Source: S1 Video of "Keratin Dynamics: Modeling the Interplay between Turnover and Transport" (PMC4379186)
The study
The authors build a set of mathematical models of how keratin is assembled, disassembled and transported in epithelial cells, and compare them with measured keratin distributions from cultured cells. Keratins form cytoplasmic intermediate filaments.

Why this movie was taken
It is the live-cell illustration of the system being modelled, with no drug or other treatment mentioned. It is a time-lapse fluorescence recording of a cell of the human hepatocellular carcinoma-derived PLC line, clone PK18-5, stably expressing HK18-YFP (human keratin 18 fused to enhanced yellow fluorescent protein). The single greyscale channel shows this tagged keratin; brighter means more tagged keratin. No separate marker for the nucleus, cell membrane or other cytoskeleton is described. Single panel, 102 frames. The printed clock (hours:minutes) runs from 00:00 h to 15:09 h, so about 9 min per frame if evenly spaced. Scale bar 10 µm.

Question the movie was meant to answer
How does the keratin network of a single cell behave over many hours? Do its filaments change in arrangement, position or brightness, and if they move, where and in which direction?

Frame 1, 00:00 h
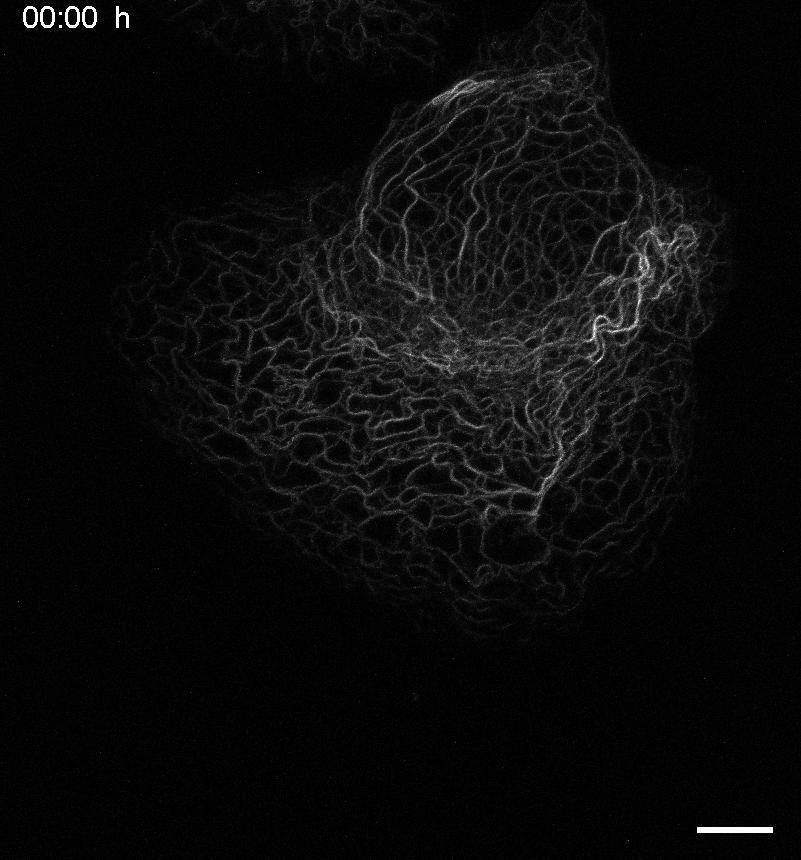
This hepatocellular carcinoma cell carries a continuous keratin network, made visible by HK18-YFP. Keratin 18 pairs with a type II partner, usually keratin 8, and these heterodimers build non-polar, rope-like filaments that give the cell mechanical resilience. Work in other cultured epithelial cells describes a cycle: new keratin particles form near the cell edge, often close to focal adhesions, then elongate and join the network as it drifts inward, helped by actin. Filaments bundle on the way, and some are stabilised around the nucleus while others disassemble into soluble subunits that can be reused at the edge. The recording tests whether an untreated cell shows such turnover and transport over 15 hours.

At the start the network is intact and graded. Thick, bright filaments form a rounded cage, probably around the nucleus, which has no marker here. Dense mesh crowds its border, and wavy, strongly bundled cables run beside it, their bends suggesting slack rather than tension. Across the broad lamella the mesh opens out, thinning to faint, short filaments at its margin. The cell is lopsided, with its cage opposite the widest lamella, so it may be polarised for migration. This gradient fits peripheral assembly and inward bundling, but greater cell thickness near the nucleus could contribute, and one frame cannot show movement.

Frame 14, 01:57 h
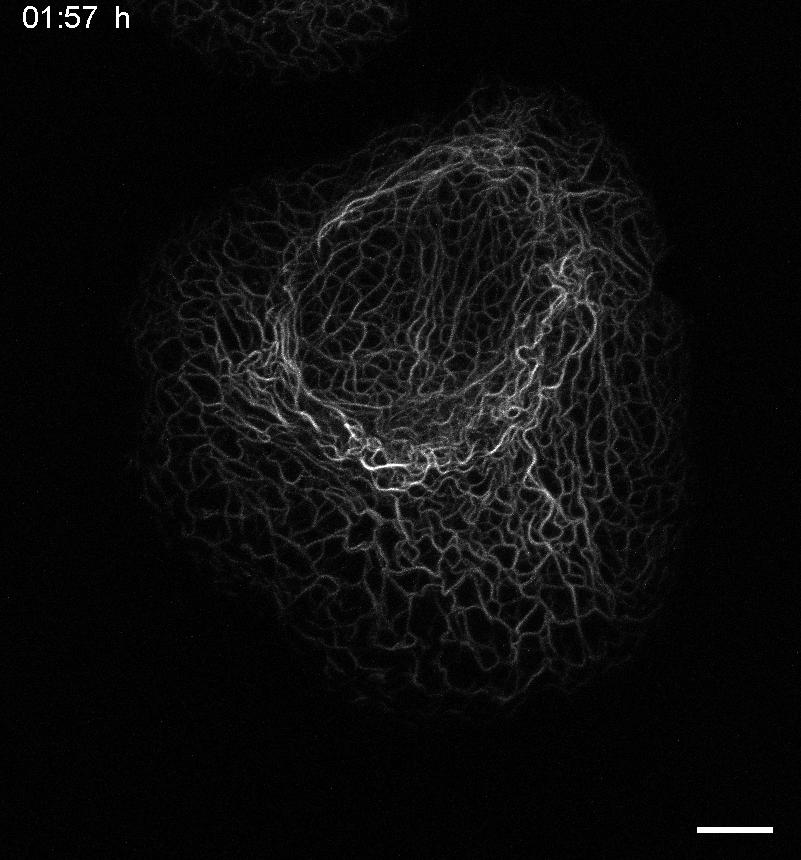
The cell is migrating toward its broad lamella, supporting the earlier guess of polarity. The perinuclear cage advances by roughly 12-16 µm while its mesh turns by about 10°, the faint outer network extends beyond its former front, and the pointed rear draws in, leaving a rounder cell. Actomyosin and adhesion turnover probably drive this, with keratin remodelled along the way.

Lamellar keratin streams toward the cage from both flanks. Filaments there move about 10-14 µm inward, although the flank margins hold still or draw back only a few micrometres, so this is real inward transport rather than only a cage running into its surroundings. The arrivals gather against the front of the cage: by about 00:54 h the oblique cable has shortened and folded into its border, where wavy filaments thicken into a bright, looped belt that persists. Sideways merging and buckling could explain this brightness without much new synthesis.

Ahead, the mesh moves forward with the cell but lags the margin by about 5 µm. Even so, fine polygonal mesh fills the newly occupied lamella, consistent with peripheral assembly, although stretching of older mesh could contribute. Over the cage, thick cables give way to finer mesh, perhaps through remodelling or a change in focal plane.

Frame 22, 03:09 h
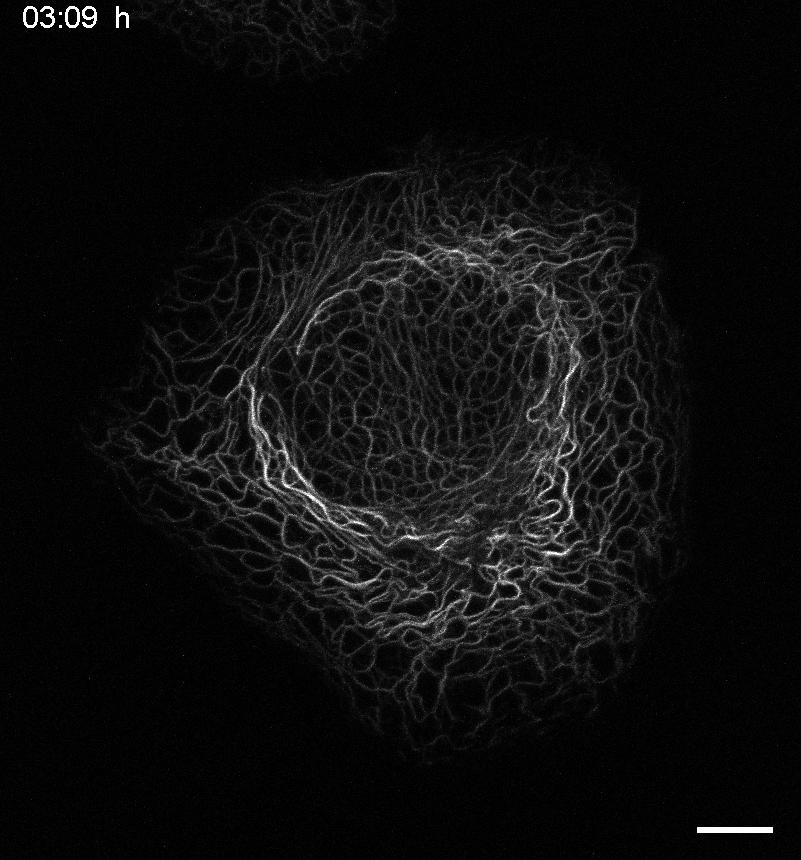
The cell keeps migrating, but its cage, and presumably the nucleus inside it, now travels faster than the cell margins. The cage advances roughly 10-14 µm, against only 5-7 µm for the leading and trailing edges, so the front lamella narrows while the keratin zone behind it widens. The cage becomes rounder and more central, and its filaments turn by another 15° or so in the same sense as before. Actomyosin forces or microtubule motors could drive both the recentring and the turn.

The network deforms unevenly. Along one front flank, the looped belt straightens into smooth, parallel cables, suggesting tension as the cell extends a pointed corner on that side. On the opposite flank, long cables buckle into tight zigzags, and the mesh ahead flattens parallel to the cage, as expected under compression. The front mesh is not simply overtaken: recognisable loops slide back and across by about 7-11 µm while the margin advances about 5 µm, so lamellar filaments are transported inward as well as gathered by the oncoming cage.

Behind the cage, aligned filaments and mesh bridge the widening zone, partly by stretching, though new assembly may contribute. Keratin stays continuous throughout, so existing filaments are largely rearranged rather than dismantled wholesale.

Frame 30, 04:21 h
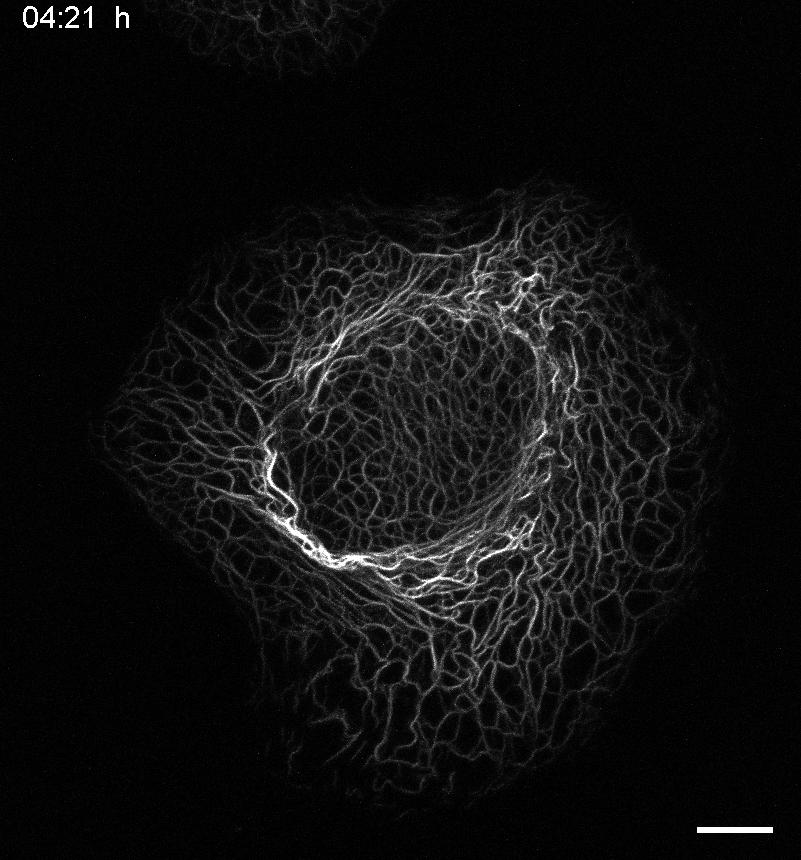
The cell now rebuilds its front lamella while the cage's advance slows: its rear border moves forward about 7 µm but its front border only 2-3 µm. The front margin gains 5-6 µm and spreads into the formerly straight flank. Keratin there is sparse, with short, apparently unconnected filaments, fitting either new peripheral assembly or stretched, thinned mesh.

Filaments now flow inward against advancing edges. On the flank opposite the pointed corner, recognisable mesh junctions travel 8-10 µm toward the cage while the margin there spreads outward by 2-4 µm, and wavy filaments ahead of the cage drift back 3-5 µm and pack into its front belt. A moving cage cannot produce this, so it is clear inward transport, probably actin-driven. The filaments left ahead realign toward the margin, and fine mesh keeps occupying the vacated edge, which argues for supply of new filaments there.

On the flank beside the pointed corner, parallel cables merge into one bright bundle, which by 04:12 h kinks sharply, suggesting that the earlier tension is lost. Local crowding could explain the brightness without synthesis. The rear margin retracts mainly before 03:45 h, and keratin bundles behind the cage. A hooked filament over the cage persists throughout, so some bundles outlast an hour of remodelling.

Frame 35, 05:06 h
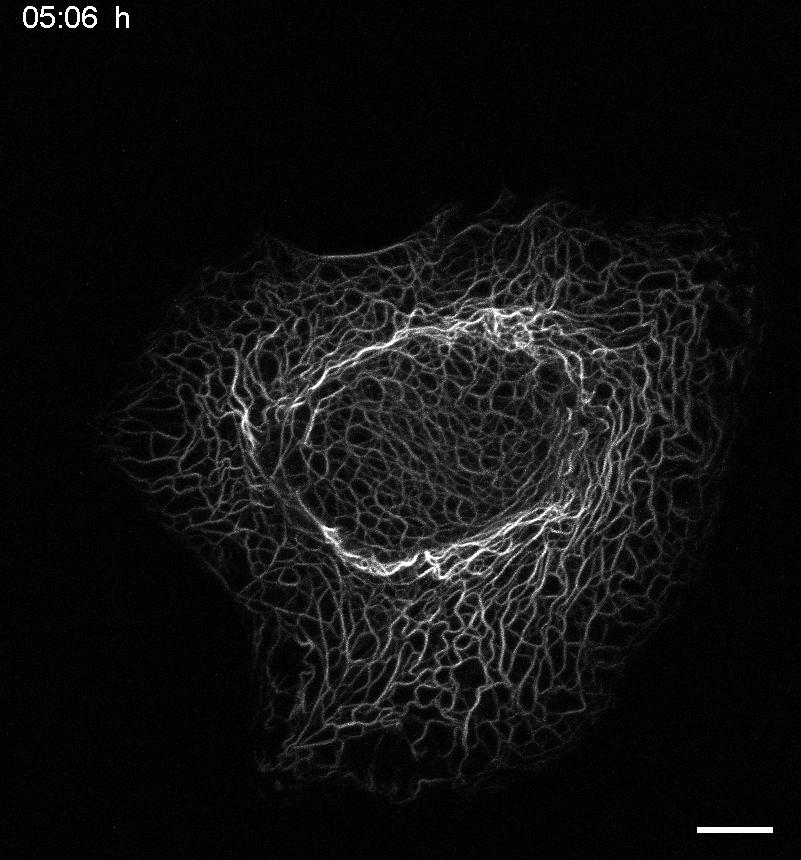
The cell's forward migration has nearly stalled, and it now spreads sideways, while its front keratin streams inward. The leading margin and the cage's front border barely move, yet mesh between them travels about 7-8 µm toward the cage, nearly 0.2 µm/min. The stationary cage and margin make this true inward transport; in mutant keratinocytes, inward movement of keratin particles stops when actin is disrupted [PMC7177522]. Loops pack into the front belt, and connected mesh still fills the lamella behind the departing filaments, which favours assembly or joining near the edge over simple thinning.

The flank opposite the pointed corner extends a new corner of roughly 8-10 µm, which faint keratin enters. The cage's rear border advances 3-4 µm, so the cage flattens into an oval along the axis between these corners, probably squeezed by cortical contraction, and its mesh turns by about 12° in the earlier sense. The rear margin draws into a concave arc edged by one smooth filament, which suggests tension between adhesions.

Beside the pointed corner, the kinked bundle loses its outer limb by about 04:48 h, probably through recoil or unbundling. Cables from that corner stay straight until 04:57 h, then gather into a wavy strand within one frame, as expected if tension is released. The hooked filament persists, carried forward with the cage.

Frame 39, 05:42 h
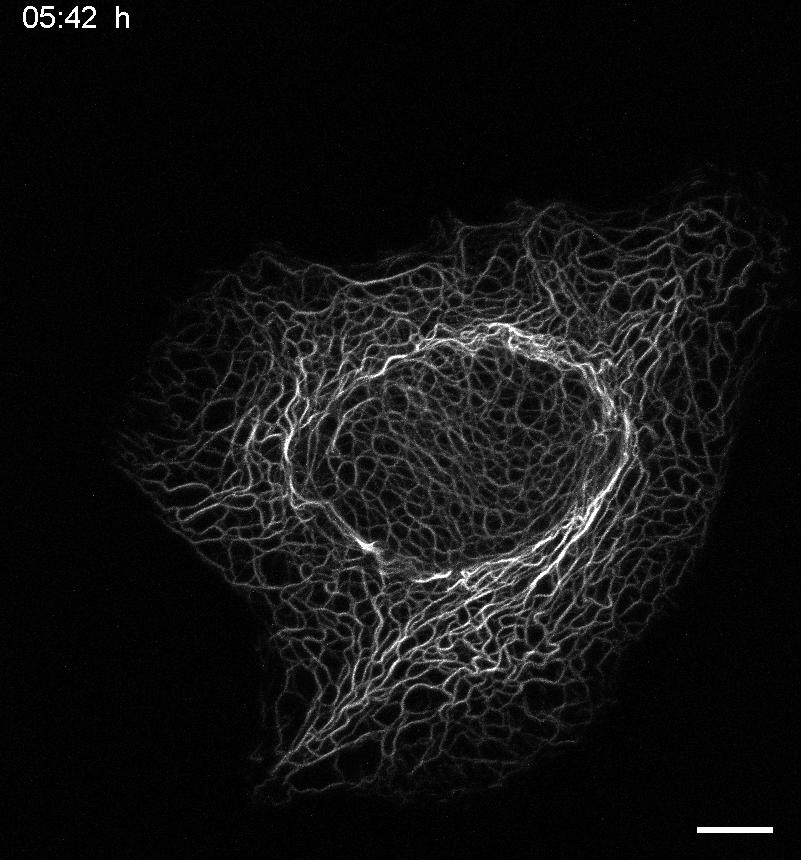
The cell turns its stalled migration toward its new corner, so the earlier sideways spreading was probably the start of a change of polarity. That corner extends another 5-7 µm and fills with connected keratin, while the old pointed corner withdraws slightly. The cage follows by roughly 3-5 µm, carrying the hooked filament.

The network realigns to match. From 05:24 h, the lamellar mesh draws into parallel cables running from a corner of the old front margin, past the cage, toward the new corner. They probably lie along a line of actomyosin tension between adhesions. Filaments gather into a bright border on the cage's advancing side, and the wavy strand beside the old pointed corner is drawn into its trailing border. Part of the old front belt thins to a diffuse band, so bundling is locally reversible; unbundling, stretching or disassembly could explain this.

The rear arc's smooth filament moves inward about 3 µm and becomes wavy, suggesting its tension has eased.

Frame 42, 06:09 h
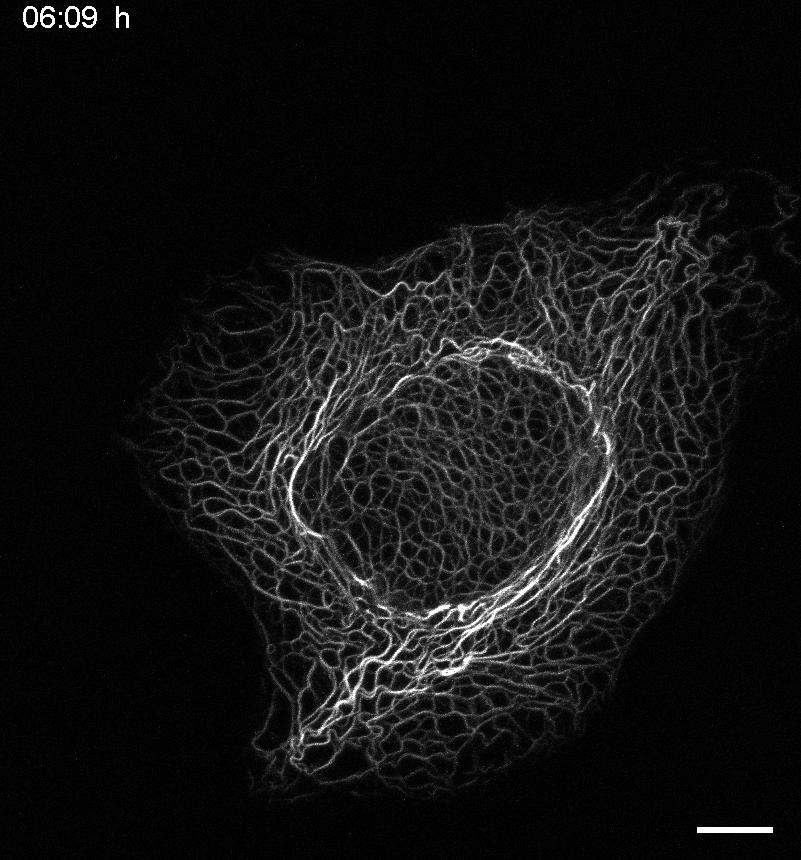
The cell's turn toward the new corner is incomplete: that corner keeps extending, but the cage no longer follows it. The cage moves steadily back toward the old front, where its border advances about 4-5 µm, against about 2 µm at the rear. After 05:51 h its side facing the new corner withdraws 2-3 µm, leaving it rounder. The nucleus was probably being pulled by forces that are now rebalancing.

At the new corner, keratin separates into two zones. Cables straighten and converge on a bright node, perhaps held by adhesion-linked actin, while thin, curled filaments occupy the margin beyond.

The cables reaching the old-front corner withdraw their tips by roughly 5 µm over the interval and stay fairly straight until 06:00 h; in the last frame they turn wavy and brighter. Gradual withdrawal before the buckling suggests inward transport together with adhesion release, with bundling rather than synthesis explaining the brightness. The advancing cage also compresses them against its front belt. Along the cage's opposite side, by the old pointed corner, filaments merge into a smooth cable. The hooked filament straightens but survives.

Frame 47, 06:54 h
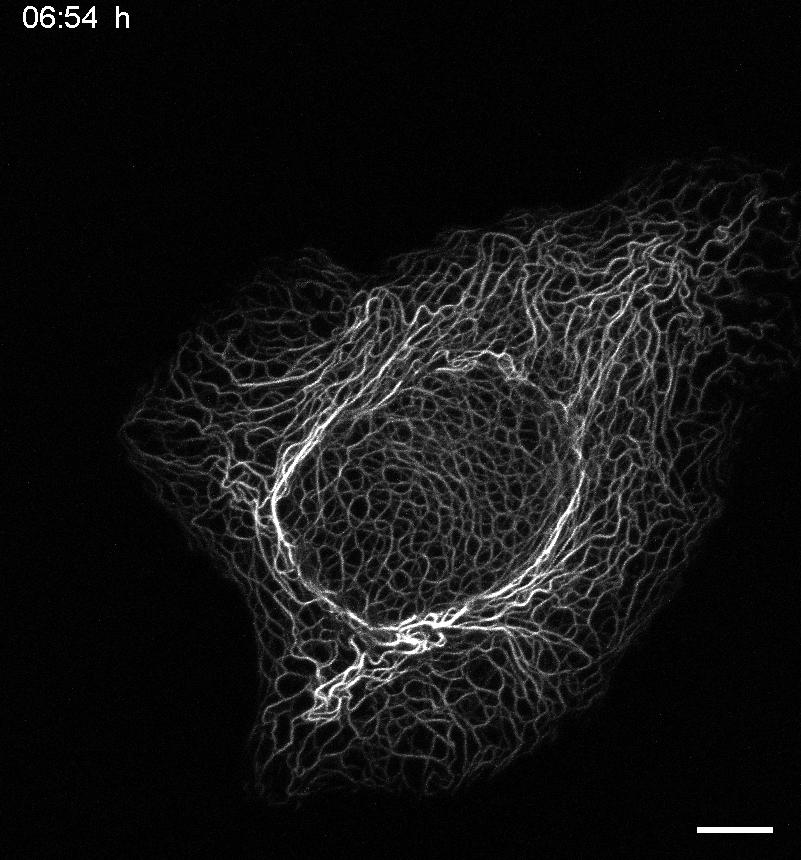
The cell's cage now backs away from the new corner toward the old pointed corner, although the outer network keeps building at the new one. Its border facing the new corner withdraws about 3 µm, while the opposite border advances about 2 µm and its drift toward the old front slows. Nuclear position and protrusion are therefore uncoupled, perhaps because traction persists at several corners.

Ahead of the moving border, filaments buckle into zigzags, as expected under compression; behind it, the tight bundle loosens into separate strands, another sign of reversible bundling. Along the rear flank, mesh aligns into long cables pointing to the new corner, where the convergence node disperses and the curled filaments beyond become a connected mesh.

Keratin flows inward around most of the cell. After 06:27 h, the thick cables at the old-front corner withdraw steadily by roughly 5-6 µm and crumple against the cage, and the fine mesh beside them moves in by 7-8 µm, with 5-6 µm on both flanks, while the margins stay within about 1 µm. Because the fine mesh moves along with the cables, recoil of single bundles cannot explain this, so inward transport is well supported. Fine mesh nevertheless still occupies the outer lamella, probably replenished by assembly near the edge.

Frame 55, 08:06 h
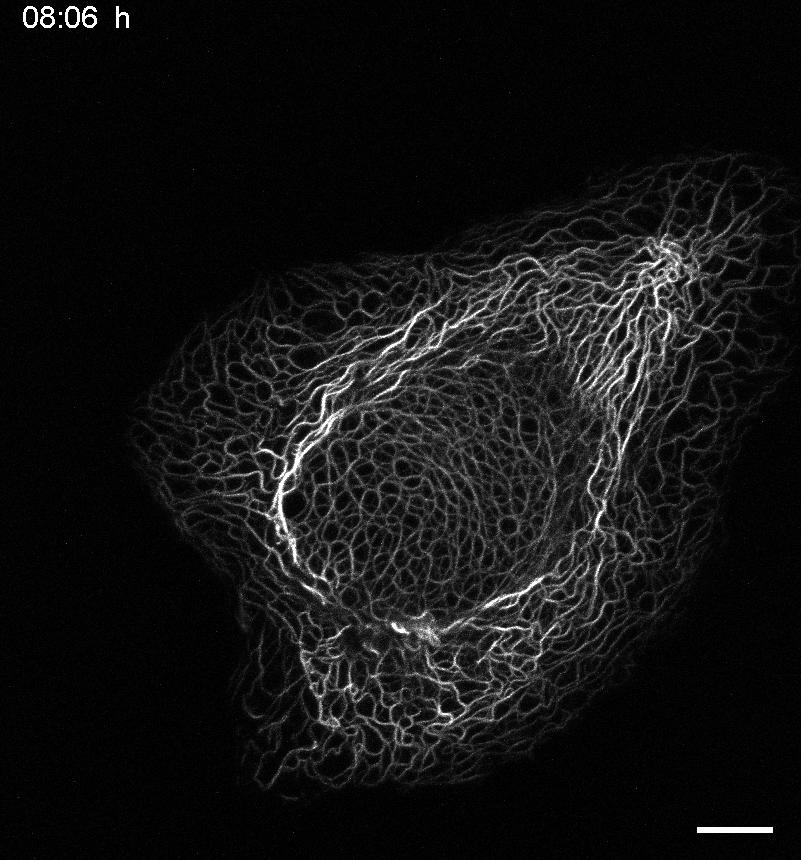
The cell dismantles its front keratin belt while the new corner becomes its main site of bundling. The thick cables crumpled at the old-front corner draw into the belt between 07:03 and 07:30 h, again inward. Between 07:39 and 07:57 h the belt itself breaks up, leaving short rods, diffuse signal and a gap in the cage border. Coarser mesh fills the lamella just ahead, so part of the belt may have unbundled and spread, but fine mesh there also keeps arriving, moving 4-9 µm toward the cage past a still margin. Local disassembly into soluble keratin may contribute, though filaments leaving the focal plane could mimic it.

From about 07:39 h, cables near the new corner converge into a bright node and fan back to the cage, probably along adhesion-anchored actomyosin. The cage stops backing away and barely moves. On its side facing the flank between new corner and old front, the tight border bundle loosens and fades, while flank cables drift inward by 3-4 µm and take over as the brightest strands.

The notch in the rear margin fills with mesh and its neighbouring lobe withdraws, smoothing the edge, while the old pointed corner blunts. The cell is consolidating its new axis.

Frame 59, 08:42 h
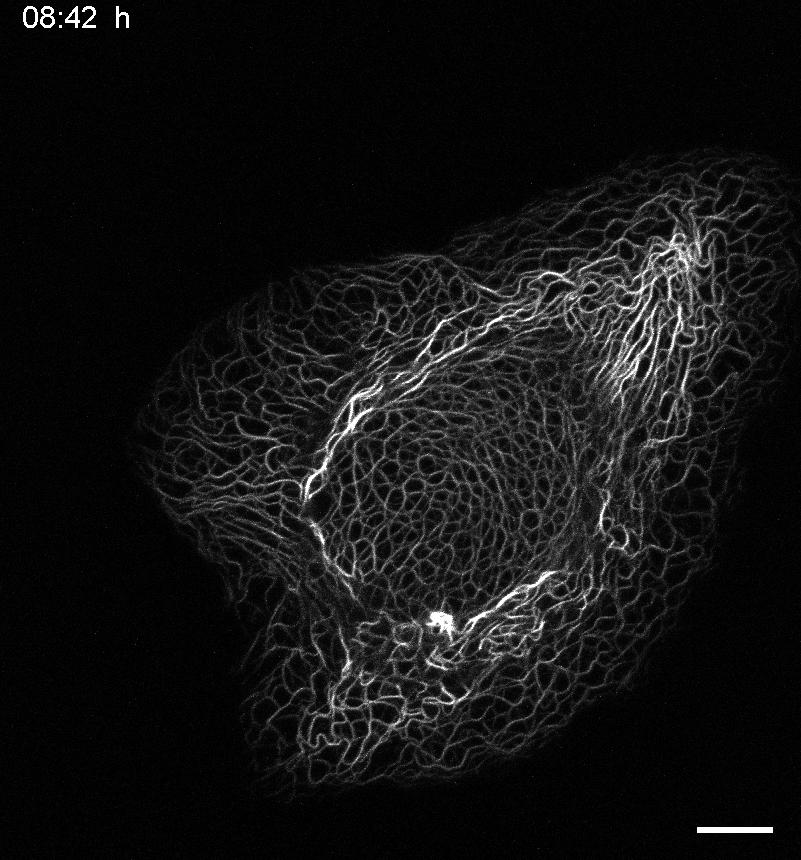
The cell resumes moving its nucleus toward the new corner, and the keratin cage travels largely as one unit. Recognisable rings in the mesh over the cage shift together by about 3 µm and keep their neighbours, so this mesh is carried rather than rebuilt. The convergence node also moves outward by 2-3 µm and loosens slightly, while its fan of cables persists.

Toward the old pointed corner, the margin stays put but the network does not: its mesh follows the cage inward by 5-6 µm, faster than the cage leaves, so this lamella shortens rather than stretches. Strands there straighten and converge on the cage's trailing border as their neighbours crowd together, and from 08:24 h that border is drawn into a sharp angle and by 08:42 h is interrupted there. Converging inward flow pressing on the border probably contributes, although tension along individual strands remains possible. On the leading side, a long cable breaks up into mesh and a short looped remnant.

At the old-front gap, diffuse signal and a rod give way to a dense tangle by 08:15 h, which then compacts. This weakens my earlier suggestion of disassembly: the diffuse patch may have been crumpled or out-of-focus filaments, though local reassembly remains possible.

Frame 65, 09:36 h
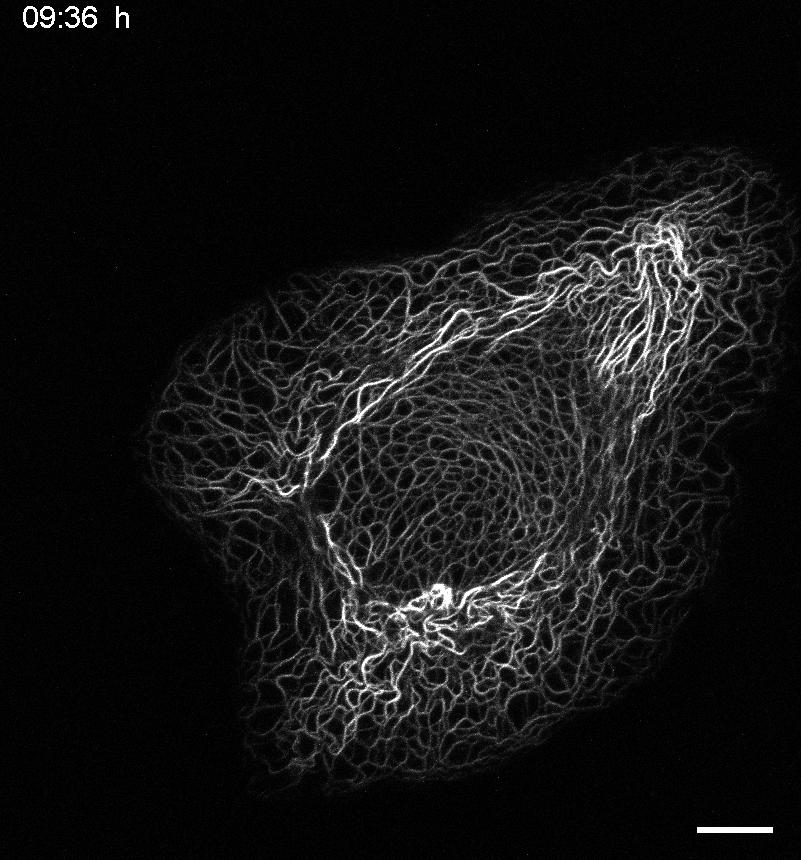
The cell keeps moving its nucleus toward the new corner while drawing keratin inward from most of its edge. A ring in the cage mesh and the compact tangle shift steadily by about 2.5-3.5 µm, so the cage still carries its network. It is not a rigid unit, however: mesh on its leading side elongates into aligned arcs, and the cable along its rear border straightens toward the convergence node, consistent with tension.

In the old-front lamella, scattered cables move inward, clearest from 09:00 to 09:18 h, and gather beside the tangle into a bright belt of wavy filaments. Fine mesh there moves in by 6-8 µm as well, and packs closer on arrival. The margin barely changes and the cage recedes from it, so a moving cage cannot have swept them up. This is true inward transport, probably actin-linked; the brightness could come from crowding and bundling alone. Fine mesh persists behind them, so it is probably replenished at the edge.

Toward the old pointed corner, mesh likewise travels about 8 µm inward although the margin withdraws by only about 1 µm, and straight strands become a brighter, wavy bundle as they pile up against the cage. The looped remnant merges into finer mesh, another reversible bundle.

